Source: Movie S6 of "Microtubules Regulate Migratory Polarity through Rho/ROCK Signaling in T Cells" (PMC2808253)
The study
The authors use drugs that act on microtubules and on Rho/ROCK signalling to ask how these affect the shape and migration of T cells, mostly in the CCRF-CEM leukaemia T cell line, with some tests in other cells.

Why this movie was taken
It is the untreated control, in primary human cells, for a companion movie of the same cell type treated with the microtubule-depolymerizing drug nocodazole. The cells are human T-lymphoblasts, made from peripheral blood mononuclear cells of a single donor by phytohemagglutinin treatment and culture with interleukin-2; the printed label reads "Human PBLs control". They were plated on glass-bottom dishes coated with the integrin ligand ICAM-1, in medium with 10% serum, with no drug; no added chemokine is mentioned for this assay. Single panel, greyscale transmitted light (looks like phase contrast; not stated), no fluorescent marker. One frame per second, 78 frames, printed clock 0 to 77 s. No scale bar is visible in the frames provided.

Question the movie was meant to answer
How do the outline, surface and position of untreated human T-lymphoblasts on ICAM-1 behave over about a minute?

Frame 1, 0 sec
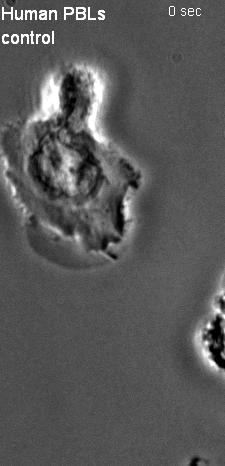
These are human T-lymphoblasts, blood T cells driven into growth by phytohemagglutinin and interleukin-2, sitting on ICAM-1, the ligand for their integrin LFA-1. In crawling T cells generally, Rac-driven actin polymerization pushes a thin lamellipodium forward, LFA-1 grips the ICAM-1 beneath it, and RhoA/ROCK-driven myosin II contracts the rear, or uropod. Microtubules, usually organized from a centrosome behind the nucleus, restrain that contractility partly by sequestering the Rho activator GEF-H1, so depolymerizing them with nocodazole can tip a cell toward rounding and blebbing. This undrugged control shows the balance with microtubules left intact.

The main cell is already spread and polarized. It extends a smooth, very thin sheet, barely darker than the background, beyond a broader lamella whose ragged dark and bright ridges are probably ruffles or folds of membrane. The rounded body behind probably holds the nucleus, and a narrow, thick knob with a strong halo projects from the opposite end, as a uropod would. That layout predicts travel toward the thin sheet, though one frame cannot show movement. No round blebs stand out on its margin. A neighbour, cut off by the field edge, is much thicker and more compact, so it is probably less spread.

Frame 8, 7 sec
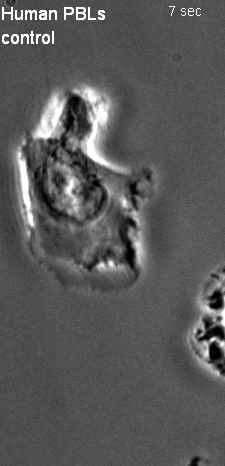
The main T-lymphoblast crawls forward, confirming the front and rear inferred earlier. The thin sheet, nucleus and uropod all advance about a tenth of a cell length in 7 s while debris on the dish stays put, so this is not stage drift. Because the uropod keeps pace with the front, protrusion and rear retraction are well coupled, probably through actin polymerization ahead and myosin II contraction with LFA-1 release behind.

The lamellipodium is rebuilt as it advances. Its smooth arc turns ragged by about 4 s, then the sheet fills out in front of the opposite flank, where ruffles gather, suggesting that protrusion is patchy. The flank it left draws inward and straightens, and a taut concave margin forms between the uropod and a side ruffle, as expected of membrane and cortex stretched between adhesions.

That ruffle becomes lobed, but without a clear bleb cycle. The compact neighbour edges into view with rounded surface lobes, which could be blebs or thick ruffles.

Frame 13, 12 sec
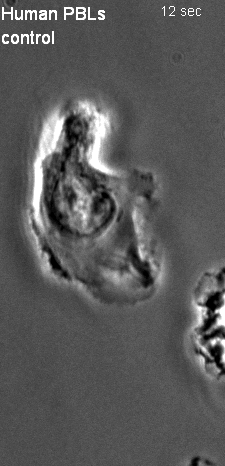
The main T-lymphoblast keeps crawling and is redirecting its protrusion toward the flank nearer its neighbour. The front there advances steadily, and by 11–12 s a thin sheet spreads outside the dark side ridge, leaving it inside the outline, probably because local actin polymerization pushes new lamellipodium past an older fold. On the opposite side of the front, the thin sheet shrinks back as the margin gathers into a dark ridge, probably a ruffle or folded membrane where protrusion has stalled.

The rear corner beside the uropod starts sharp and square, then rounds and slides inward over these 5 s, which fits release of an adhesion followed by cortical contraction. The uropod follows and its neck merges more smoothly into the body. A rounded lobe becomes distinct in the probable nucleus, possibly a deformation or just a focus change.

The side ruffle flattens into a thin, pale flap, not the rounded swelling of a bleb. The neighbour's surface also reshapes into jagged folds and a thin marginal flap, favouring ruffles over blebs.

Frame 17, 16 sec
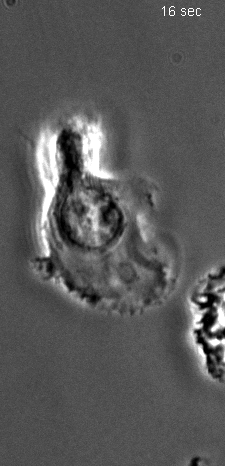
The T-lymphoblast keeps crawling toward its neighbour's side, and its rear is now clearly being drawn in. The outer flank beside the uropod loses its shoulder and slides inward, leaving the uropod a narrower, denser stalk that follows as fast as the front advances. Myosin II contraction with LFA-1 release would produce this. Short parallel striations appear at the concave base of the uropod by 15–16 s, probably wrinkles of compressed membrane and cortex. At the front end of the same flank, a ragged knob stays behind as the flank retracts, perhaps a lingering adhesion or a collapsed ruffle.

The front turns from a smooth sheet to a finely toothed edge, while another thin sheet spreads outside the older fold toward the neighbour, so protrusion continues in patches. A small ring in the lamella, clear from about 13 s, could be a macropinosome closed from a ruffle.

The probable nucleus now looks like a single round body, so the earlier "lobe" was more likely an internal chromatin or nucleolar feature, or a passing deformation. No blebs form.

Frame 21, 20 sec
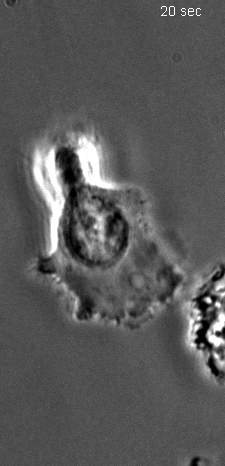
The T-lymphoblast is shortening its rear while the rest of the cell keeps moving. The uropod tip advances faster than its base, so the stalk becomes a stubbier, dense knob, as expected if myosin II contraction pushes its contents forward. The fine striations travel with its base, consistent with persistent cortical wrinkles. The nucleus moves forward and becomes slightly oval, perhaps squeezed from the sides or behind.

The lamella flattens as its side flap, the pale gap beside it and the old fold merge into one thin sheet. Its curved margin toward the neighbour becomes a straight edge ending in a pointed corner; the corner nears the neighbour, but contact is not clear. The leading edge still advances, now scalloped by small ruffles. On the outer flank, the ragged knob stays almost fixed to the dish while the margin beside it caves inward, favouring a lingering adhesion over a simple collapsed ruffle.

The ring persists and moves with the lamella, which fits a vesicle such as a macropinosome. No blebs form.

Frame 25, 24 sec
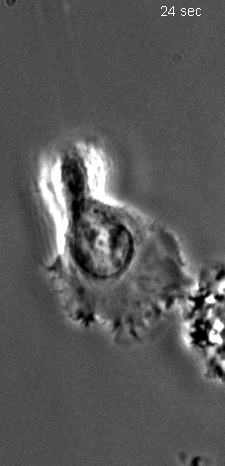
The T-lymphoblast touches, or at least overlaps, its neighbour while pulling in the rear on that same side. The square shoulder beside the uropod slides inward from 21 s and becomes a smooth slope by 24 s, consistent with adhesion release and myosin II contraction. Just ahead of it, a thin sheet bulges outward from about 22 s, leaving a darker fold inside, so new actin-driven protrusion probably starts right beside the retracting margin. The pointed corner meets the neighbour's ruffled edge at about 23 s; whether the membranes adhere is unclear.

The nucleus advances faster than the uropod tip and rounds up, while the uropod's neck lengthens. The shortening seen earlier was therefore temporary, and front and rear are only loosely coupled second by second. The outer-flank knob thins to a small spike, as if its lingering adhesion is letting go.

The leading edge pushes out thin lobes with radial folds. The ring flattens and fades, perhaps a deforming vesicle or one leaving focus. No blebs form.

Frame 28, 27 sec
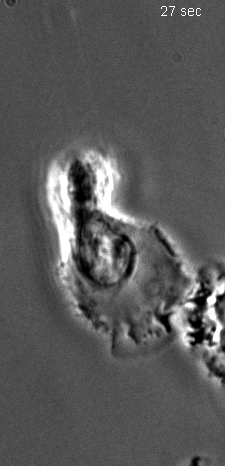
The T-lymphoblast lets go along its outer flank while it rebuilds its leading edge. The last spike there frays into fine threads at 25 s, likely retraction fibres, and is almost gone by 27 s, leaving the flank smoother and drawn inward. This supports a lingering adhesion that finally released under contraction.

At the front, one small lobe widens each second into a thin fan with a sharp outer corner, extending past the older ruffles, as expected of fresh actin polymerization. Beside the neighbour, the ruffles condense into a dark, thick wedge. On the flank behind it, the sheet that bulged at 24 s narrows to a short, straight ridge, probably folding back on itself.

The uropod tip moves forward no farther than the nucleus and swings toward the neighbour's side, so the rear does not yet regain the ground it lost, even though the flank has been freed. The nucleus tapers toward the uropod neck. The lamellar ring is clear again, so its earlier fading was not loss of the vesicle. No blebs form on this cell.

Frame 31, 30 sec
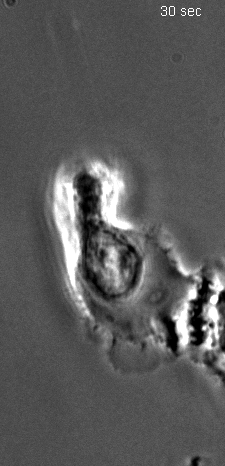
The T-lymphoblast keeps its whole body moving while protrusion becomes concentrated in one lobe beside the neighbour. The uropod tip and the front of the nucleus advance by about the same distance over these 3 s, so the rear is again keeping pace. The leading fan advances too, but its sharp outer corner rounds off and its edge becomes crimped, probably as uneven actin polymerization leaves parts of the edge behind.

The outer flank draws inward and smooths as the halo extends forward along it, suggesting a thicker, steeper margin after adhesion release, pulled in by cortical tension. On the opposite flank, the dark ridge breaks up by 29 s into a thin, notched flap, so the earlier fold-back was not a lasting retraction.

Facing the neighbour, the wedge thickens into an upright wall, perhaps membrane piling up where the cells meet; adhesion remains unproven. The ring stretches into an oval at 29 s and partly recovers, favouring a deformable vesicle. No blebs form on this cell.

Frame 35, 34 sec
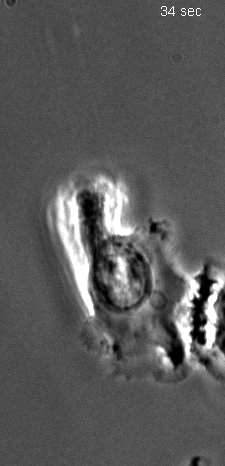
The T-lymphoblast's rear now gains on its front: the uropod tip advances roughly a third farther than the nucleus, while the leading edge makes the least headway. The nucleus overtakes much of the lamella and closes on the ring, which moves little. This slow ring favours a vesicle held in the spread lamella rather than one carried with the nucleus.

Protrusion spreads out again, weakening the earlier idea that it was concentrating in one lobe. The central fan stalls into a low, scalloped edge, while a thin rounded flap opens at the front of the outer flank from 31 s. Its pale, flat look suggests new lamellipodium rather than a bleb. Beside the neighbour, the dark wedge pushes forward with a small lobe ahead of it.

On the flank behind the contact, the notched flap condenses into a dark knob by 33–34 s. It stays nearly fixed to the dish while the cell moves past, probably collapsed membrane on a lingering adhesion, as on the outer flank earlier.

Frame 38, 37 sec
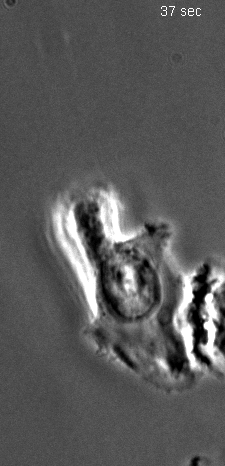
The T-lymphoblast moves forward as a unit again: uropod tip, nucleus and leading edge now advance by similar distances, so the rear's gain on the front was temporary. The front reorganizes as the scalloped edge fills out into a nearly continuous, smooth arc, its thin lobe beside the neighbour still extending. Just inside, a small dark spot lengthens into a streak parallel to the edge, probably a ruffle folding back as new actin-driven lamellipodium spreads beyond it. The outer-flank flap collapses into a pointed, ragged corner, so that protrusion was brief.

Behind the contact, the dark knob stays almost fixed while the margin linking it to the uropod base straightens into a taut line. A thin web is drawn out between knob and nucleus, strengthening the case for a lingering adhesion under tension.

The ring fades but now shifts forward at least as far as the nucleus, weakening my suggestion that the lamella holds it back; the nucleus may be pushing it. No blebs form on this cell.

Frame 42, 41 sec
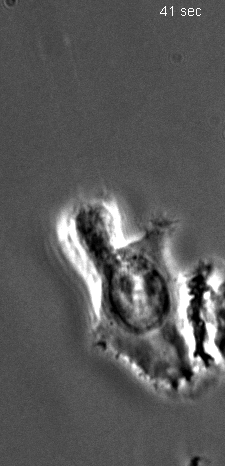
The T-lymphoblast keeps heading obliquely toward its neighbour's side, but its rear now lags. The nucleus moves forward and sideways that way, roughly half as far again as the uropod tip or more, so the cell stretches for the moment. The stalk tilts and swells into a rounder, dense head, perhaps as cortical contraction rounds it up. At the front, the dark streak fades by 39 s, so that ruffle probably flattened into the lamella. The outer half of the front makes little headway and draws in at its corner, its arc straightening into a beaded margin of small ruffles or folds. The thin lobe beside the neighbour still extends, so protrusion is biased to that side.

Behind the contact, the dark knob barely leaves its place on the dish but thins and frays into spikes by 40–41 s. The margin in front of it caves inward, as expected of an adhesion being peeled off into retraction fibres; it has not yet released. Its hold may be part of why the rear falls behind.

The probable vesicle, pinched between nucleus and side wedge, is round at 38 s, then elongates and fades, consistent with nuclear squeezing or focus change. No blebs form on this cell.

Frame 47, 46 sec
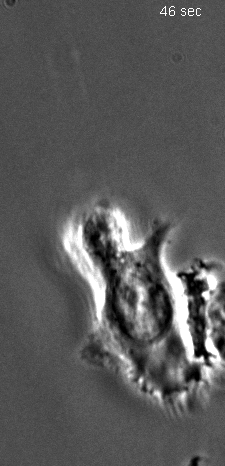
The T-lymphoblast keeps crawling but reopens protrusion at its outer front corner, so its bias toward the neighbour was not lasting. The dark, collapsed corner begins to spread at about 43 s and becomes a thin, textured flap reaching outward by 46 s, probably new actin-driven lamellipodium or a ruffle; its flat, uneven shape does not suggest a bleb. Meanwhile the smooth lobe beside the neighbour breaks into a fringe of fine radial folds, although the front there still advances.

Behind the contact, the knob's spikes gather into a single tapered horn by 46 s. Its tip moves forward much less than the body, while the margins on either side cave inward, so the adhesion probably still holds under cortical tension but may be starting to slip.

The nucleus and uropod advance by similar distances, and the nucleus lengthens along the direction of travel, perhaps squeezed from the sides. Just ahead of it, the dark side ridge condenses into a round patch, either the earlier vesicle or thickened cytoplasm.

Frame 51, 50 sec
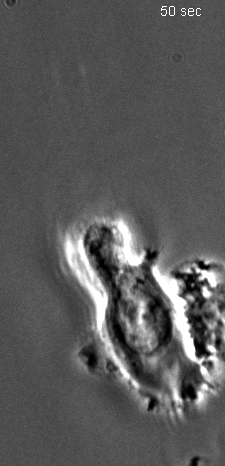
The T-lymphoblast finally pulls in the horn behind the contact, so the adhesion that was slipping at 46 s has probably let go. The tip's fastest retreat comes at about 47–49 s; it overtakes the nucleus's forward pace, and the horn shrinks to a small, dark, spiky stub, as expected when stretched membrane and cortex recoil under myosin II contraction. This release does not yet speed up the uropod, whose tip advances somewhat less than the nucleus. The nucleus now moves straight ahead with almost no sideways drift, so the cell runs alongside its neighbour instead of heading into its side; the neighbour may be a barrier, or the front may simply have turned.

The outer front flap gathers into a dark knob that stays almost in place on the dish while the flank beside it smooths and draws inward, leaving a smaller remnant between them, probably lamellipodium condensing over a lingering adhesion. The outer front margin loses much of its beading and becomes a smooth, halo-lined edge with one dark spike, suggesting a thicker, less protrusive edge. Thin fringes persist beside the neighbour, where the dark wedge thickens, so protrusion favours that side again. No blebs form on this cell.

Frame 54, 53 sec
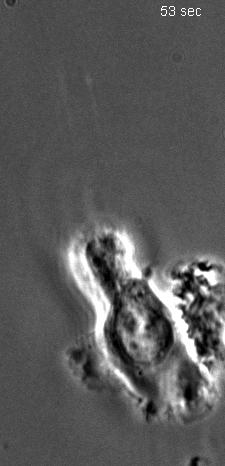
The T-lymphoblast keeps crawling straight alongside its neighbour while reopening protrusion at two places on its front. At the outer flank, the dark knob spreads outward from about 51 s into a thin, textured flap with a fuzzy rim. New actin-driven lamellipodium probably grew from it, and its flat, uneven look does not suggest a bleb. Beside the neighbour, the fine fringe fills out into a smooth, rounded fan with the dark wedge inside it. Between them, the dark spike barely advances.

Uropod tip and nucleus advance by similar distances, so the rear has picked up speed and matches the body again. The stub behind the contact shrinks to a small bead and moves forward faster than the nucleus, which supports full release. The notch beside it becomes shallower, and the uropod's head narrows.

Faint threads far behind the uropod shift forward with the cell, so they are probably membrane tethers trailing from it rather than retraction fibres fixed to the dish. No blebs form on this cell.

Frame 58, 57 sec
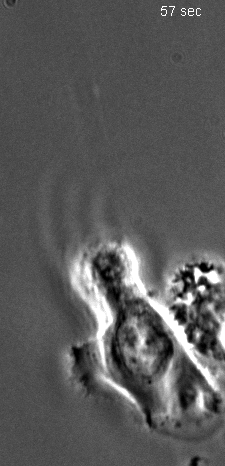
The T-lymphoblast now builds one broad, thin lamellipodium across the inner half of its front, its clearest protrusion for some seconds. The fan beside the neighbour widens each second into a pale, smooth arc. At first it only spreads sideways, but from about 55 s its edge also outruns the nucleus, probably through coordinated actin polymerization, and leaves the dark wedge and small folds inside. The dark spike sharpens by 55–56 s and then forms the arc's outer corner, perhaps an adhesion or fold anchoring its edge.

The outer-flank flap stops extending outward. It stays nearly in place on the dish while its fuzzy rim becomes ragged and sharp-cornered, as expected if its protrusion has stalled and it is flattening or starting to collapse.

Uropod and nucleus again advance by similar distances, straight ahead along the neighbour's side. The bead behind the contact is almost absorbed, leaving a straight, taut flank. The far threads keep shifting forward with the cell while others nearer the uropod curve loosely, supporting trailing tethers over dish-fixed fibres. No blebs form on this cell.

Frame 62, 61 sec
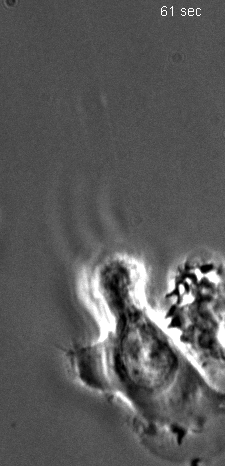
The T-lymphoblast now drives its broad lamellipodium ahead of the rest of the cell: the thin leading arc advances about one and a half times as far as the nucleus, while the uropod tip roughly matches the nucleus. The dark wedge beside the neighbour fades by 60–61 s as the lamella there becomes flatter and more even, so its folded membrane has probably been smoothed into the spreading sheet.

The front also widens toward the outer flank. From about 59 s, thin ruffled membrane spreads beyond the spike that marked the arc's corner, so that spike was not a lasting anchor. A small spot inside the arc thickens into a dark hook that soon lags as the edge moves past, probably a new fold or ruffle.

The outer-flank flap retracts slightly; its ragged rim becomes smooth and haloed, and fine threads project from its rear corner, probably retraction fibres. The neighbour's facing surface sharpens into spiky folds. No blebs form on the main cell.

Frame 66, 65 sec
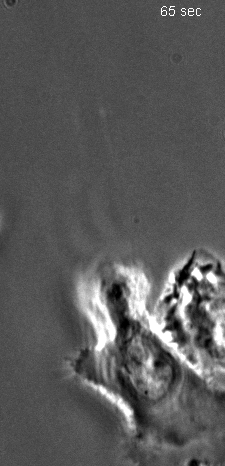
The T-lymphoblast tightens its outer flank while the rest of the cell moves forward. The flap there loses its broad front edge and tapers to a spiky tip that stays close to its place on the dish. The notch ahead of it opens into one long, gently concave, haloed margin reaching the front. Contraction pulling on a small remaining adhesion would produce this. More fine parallel striations appear between flap and nucleus, probably membrane and cortex folding as the nucleus moves past.

Uropod tip and nucleus advance by similar distances. The uropod's dark core narrows and its tip pales, perhaps thinning or lifting out of focus. The dark hook in the lamella flattens into a faint smear by 64–65 s, as earlier folds did, but the leading arc is now largely leaving the field, so its speed cannot be judged.

The neighbour's spiky folds align into one long ridge by 64–65 s, and a thin, pale margin spreads beyond them toward the uropod, again favouring ruffling over blebbing. No blebs form on the main cell.

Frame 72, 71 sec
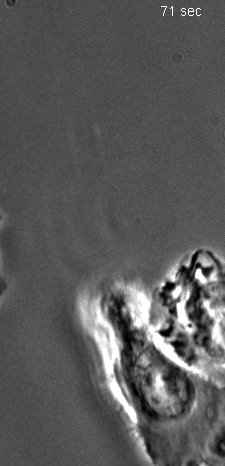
The T-lymphoblast finishes clearing its outer flank. The remaining tip of the flap slides inward from about 66 s with little forward movement, shrinks to a small dark spot by 69 s and is absorbed by 70 s. This fits gradual detachment of the last adhesion under cortical tension, perhaps with myosin II contraction. The notches around it disappear, leaving one almost straight, haloed margin from uropod to front. The parallel striations crowd together and merge into this margin as the flap is drawn in, supporting folds of slack membrane and cortex.

Uropod, nucleus and trailing threads shift forward by similar distances, so rear coupling continues. With the flap gone, the cell looks narrower. A small round body becomes distinct at the nucleus's rear by 70 s, perhaps a vesicle or nuclear lobe.

The neighbour's long ridge breaks into curled, looping folds while its thin margin widens toward the uropod, which again suggests ruffling. A third cell's lobed margin enters the field. No blebs form on the main cell.

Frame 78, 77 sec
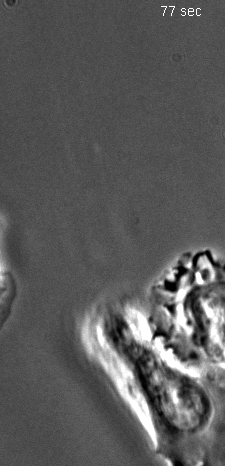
The T-lymphoblast ends the movie still crawling with its polarity intact, and its outer flank is now pulled into one smooth line. The stepped margin beside the nucleus straightens by about 74–75 s and its halo becomes a continuous tapering band, suggesting a thick, steep edge under cortical tension with no adhesion left to dent it. The uropod and nucleus cover similar distances, but the nucleus also shifts sideways toward the neighbour, so the cell axis tilts that way.

Several small round bodies line up between nucleus and uropod by 75 s. This favours vesicles or other organelles in the neck over the nuclear lobe I suggested at 71 s. The far threads again travel with the cell, as trailing tethers would.

The neighbour's margin facing the main cell turns from smooth to scalloped from about 74 s, probably ruffling, while the third cell pushes a smooth, rounded lobe further into view. The main cell forms no clear blebs: over 77 s, with no drug present, protrusions change in patches while front and rear stay coupled.

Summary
This T-lymphoblast crawls with a persistent front and rear: probably actin polymerization extends thin lamellipodia, LFA-1 grips ICAM-1, and myosin II contraction draws in the rear. No molecule was imaged, so this mechanism comes from other work. The polarity is present at 0 s and persists to 77 s, while the probable nucleus moves about one and a third starting cell lengths.

Protrusion is patchy. A smooth sheet at 0 s becomes ruffled by 24 s, re-forms as an arc by 37 s and becomes a broad lamellipodium at 57–61 s, which largely leaves the field by about 65 s. The rear follows closely but unevenly: the uropod gains on the nucleus at 30–34 s, slows at about 37–50 s and then keeps pace again. Side remnants linger on the dish, probably as adhesions, then are drawn in: the outer flank by 27 s, the flank behind the contact by about 50–57 s, and the outer flank again by 70 s. The cell narrows from a broad spread shape to a slim one. It meets or overlaps its neighbour at about 23 s and keeps crawling.

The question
The movie answers the question partly. For the main cell it is clear: the outline stays polarized but its edge changes every few seconds (0, 24, 37, 57 s), the surface forms thin sheets, ruffles and folds with no clear blebs, and the position shifts steadily against fixed debris. The path is not one simple curve: the cell heads increasingly toward the neighbour's side until about 41 s, runs almost straight alongside it at 46–57 s, and turns toward that side again by 71–77 s.

Limits remain. Only one cell is followed almost whole, and its front is cut off late, so the final leading edge at 77 s is uncertain. The neighbour is thicker, and its lobes look more like ruffles, but small blebs there cannot be excluded. Without a scale bar, speed is only relative. In the companion nocodazole movie, the one cell in view is compact, pushes out rounded dark lobes at one end within 10–25 s and shows no broad thin sheet; the contrast fits, but it compares single cells.

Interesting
1. Faint threads far behind the uropod travel forward with the cell (37, 57, 77 s), keeping nearly the same distance from it. They may be membrane tethers trailing free of the dish. In T cells on ICAM-1 the uropod is usually detached and projects upward (PMC2994845), which would lift such threads off the surface. I am confident of the movement, less of their nature; an optical ghost of the cell is not excluded. A membrane dye with TIRF or interference reflection would show whether they touch the surface.

2. Flank knobs stay nearly fixed while the body passes, then release (24–27, 34–50, 50–70 s). They may be LFA-1 adhesions released by contraction, or by calpain 2, which T cells need to release LFA-1 adhesions at the rear (PMC2994845). I am fairly confident that they linger, less so of the cause. Imaging talin or active LFA-1, with ROCK or calpain inhibition, should test which sets release time.

3. The cell keeps crawling after meeting its neighbour, and its sideways movement stops while it passes along the neighbour's flank (46–57 s), then resumes. T cells may slide past one another without stopping, perhaps steered by contact as if by a wall. Confidence is low, since this is one encounter, membrane adhesion is unproven and the front may have turned by itself. Tracking many encounters against isolated cells, with contrasting membrane labels, would test it.

